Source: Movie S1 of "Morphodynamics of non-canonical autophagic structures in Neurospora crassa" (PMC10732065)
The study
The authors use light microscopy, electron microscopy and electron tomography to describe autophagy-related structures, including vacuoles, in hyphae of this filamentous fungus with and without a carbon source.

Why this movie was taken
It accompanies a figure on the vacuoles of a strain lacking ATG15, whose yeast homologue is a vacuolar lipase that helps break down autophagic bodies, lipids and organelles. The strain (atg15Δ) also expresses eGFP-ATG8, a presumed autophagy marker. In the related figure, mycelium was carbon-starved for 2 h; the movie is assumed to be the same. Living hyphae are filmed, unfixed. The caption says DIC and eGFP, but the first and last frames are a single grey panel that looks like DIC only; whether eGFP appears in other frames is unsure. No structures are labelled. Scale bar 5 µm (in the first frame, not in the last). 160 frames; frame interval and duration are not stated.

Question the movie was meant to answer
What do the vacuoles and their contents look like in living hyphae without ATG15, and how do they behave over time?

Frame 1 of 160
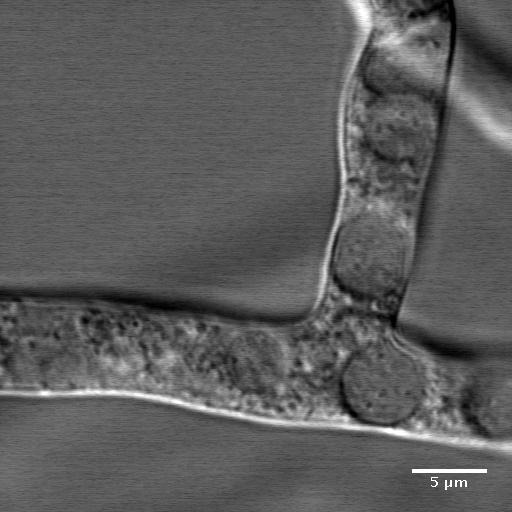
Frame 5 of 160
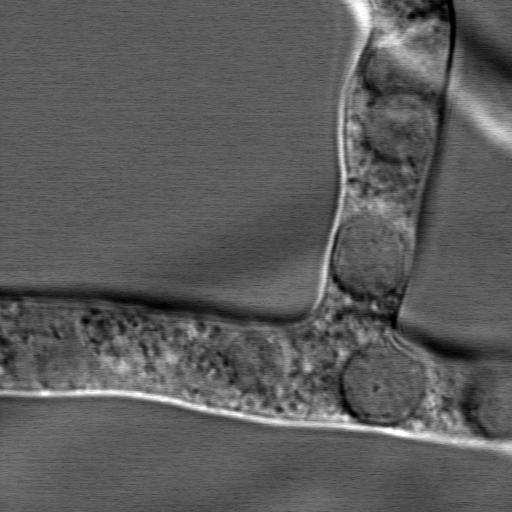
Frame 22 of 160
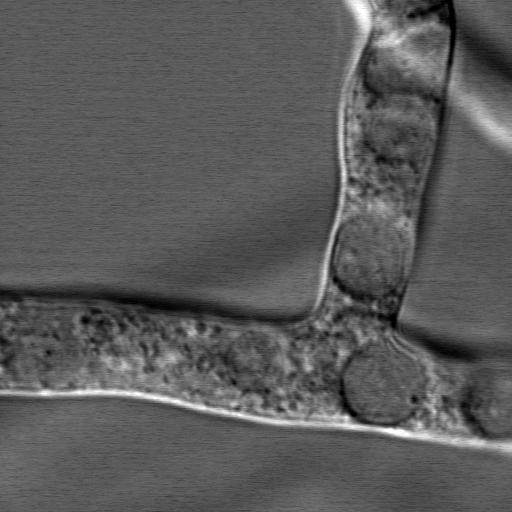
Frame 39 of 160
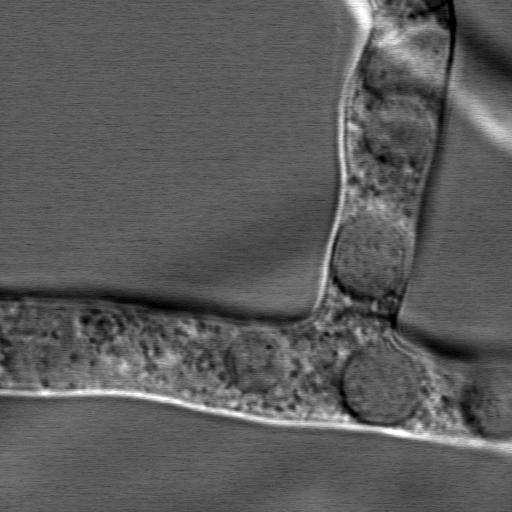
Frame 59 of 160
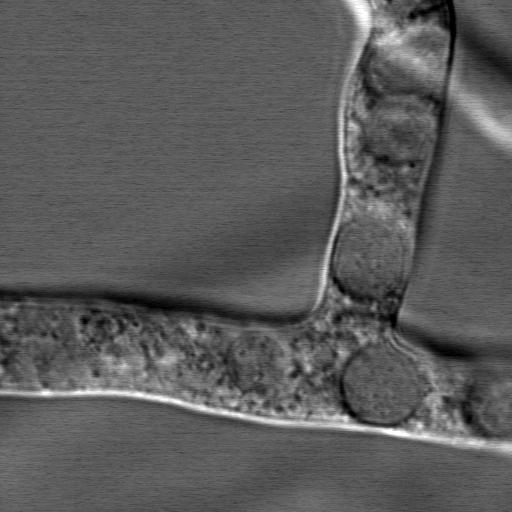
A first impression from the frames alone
Two possible classes of luminal content: fine ATG8-linked specks and a few very dark particles without ATG8 excess. The frames show a fine, low-contrast grain and occasional much darker specks, for example near the centre at frame 5, low near the rim at 98, and in the upper part at 110. The earlier comparison with the companion eGFP movie linked the finer specks, but not the darkest ones, to eGFP-ATG8. The darkest could be polyphosphate, lipid-rich cargo, or old bodies that have lost eGFP signal. Few dark particles were available, so the split is tentative.

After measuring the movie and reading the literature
Darkest specks in one vacuole lack autophagy marker
In a fungus lacking a vacuolar lipase, moderately dark specks in the vacuoles coincide slightly more than chance with an autophagy marker, while the darkest specks in one of four vacuoles do not; the other three neither confirm nor exclude this, and what the specks are is untested.

Fungal cells without the vacuolar lipase ATG15 retain debris in their vacuoles. The first reader proposed two kinds: fine specks carrying the autophagy marker ATG8 and a few very dark ones without it. The split is seen in one vacuole of four; the other three do not settle it. No stain, control strain or second field exists, so identity and cause are untested.

The dark specks are real: compact, two-lobed, about 0.35 µm across, far above noise. The eGFP movie is the same field recorded together: the channels correlate in all four vacuoles at lag zero only.

In the junction vacuole, 103 of 457 medium-dark specks have raised eGFP, but only 9 of 105 of the darkest. The difference in mean signal is firm under block resampling (-0.52, CI -0.73 to -0.29) and survives splitting the movie, dropping the clearest run, and separating centre from rim.

Several results go against a general claim. In the other vacuoles pooled the difference is -0.17, CI -0.39 to 0.04, and 5 of the 19 specks above 5 SD have raised eGFP. Darkness shows no gap between classes. The junction detections merge into only 12 episodes. A slight eGFP deficit near the darkest specks is not centred on them (all), so it is no proof of a solid body. The ATG8 link of other specks is also weak: 14.0% against 8.5% by chance in the junction, absent in the mid vacuole, and absent for the faintest specks in the junction.

Depth is the main rival: one kind of particle, dark in focus and faint out of focus. A faintly green rod drifting outside the hypha, probably a bacterium, serves as a control. Its contrast changes with depth, but its darkness tracks its green signal (Spearman 0.86), and 26 of 33 dark frames exceed a green level reached by 1% of chance windows. Strong darkness thus marks the confocal plane for that object; applying this to small bodies in the lumen is inference. It makes depth alone unlikely for the junction result.

The remaining rival is number. Most frames show one very dark speck, a few show two. One or two odd bodies could produce everything.

The source figure already says DIC and fluorescent particles "mostly colocalize", without counts or a description of exceptions. Retained autophagic bodies are known in yeast and Aspergillus atg15 mutants, and polyphosphate storage is stated in the paper. What is new is a small count of exceptions in one vacuole.

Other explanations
1. One population seen at different depths (0.2). FOR: the rod changes contrast with depth; no gap in darkness; single specks cannot be followed through depth. AGAINST: an ATG8-bearing population should have most eGFP when darkest; the junction shows the reverse, and the rod control ties darkness to focus.

2. One or two unlabelled odd bodies in the junction give most events (0.4; it would leave the observation true but not a class). FOR: 37 of 43 frames with >5 SD specks have one; 12 episodes; absent or unresolved elsewhere. AGAINST: frames 21, 28-31, 140 and 154 each show two separated specks above 4.5 SD, which sets only a minimum of about two.

3. Chance eGFP load (0.1). AGAINST: junction block-bootstrap CI excludes zero. FOR: four vacuoles were tested, and particles repeat across blocks.

4. Noise, scan lines or rim (under 0.03). AGAINST: amplitude, shape, persistence, flat radial density.

5. Cytoplasmic granules above or below the lumen (0.1). FOR: plausible for the mid vacuole, which has overlying granular cytoplasm and 42 very dark detections. AGAINST for the junction: flat radial density and the focus control.

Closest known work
PMC10732065 (source, passages opened) is nearest: same field, "mostly colocalize". What is left as new is a count of the exceptions: in one vacuole the darkest DIC specks have no ATG8 excess, and the overall overlap is only slightly above chance by this measure.
PMC9700044 (passages opened): yeast atg15Δ vacuoles hold many autophagic bodies by phase contrast, almost none in atg15Δ atg2Δ. Same mutant and bodies; no ATG8-negative class in passages read. The near absence in atg2Δ speaks mildly against large non-autophagic bodies, in yeast.
PMC11335778 (passages opened): Aspergillus oryzae Δatg15 with EGFP-Atg8; bodies around whole nuclei. No such split in passages read.
PMC8348048 (passages opened): review; microautophagy can deliver lipid droplets to the lumen. No ATG8/DIC comparison in passages read.
PMC8510523, PMC10453639 (search abstracts only): vacuolar polyphosphate; Atg15 lyses autophagic bodies and MVB vesicles.

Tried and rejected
Generality across vacuoles: not supported; three other vacuoles pooled give -0.17, CI -0.39 to 0.04. Displacement of luminal eGFP by a solid body: rejected, deficit not centred. Two discrete darkness classes: no gap found. "Fine specks are ATG8-linked": narrowed to a small excess for medium-dark specks in 3 of 4 vacuoles. Bright DIC lobes as an independent test: they rise and fall similarly but belong to the same bodies. Following one speck through depth: prevented by decorrelation between frames. First correlation script printed nothing and used misplaced centres; corrected. The rod green threshold of 4 was checked against chance (10%) and a stricter one added.

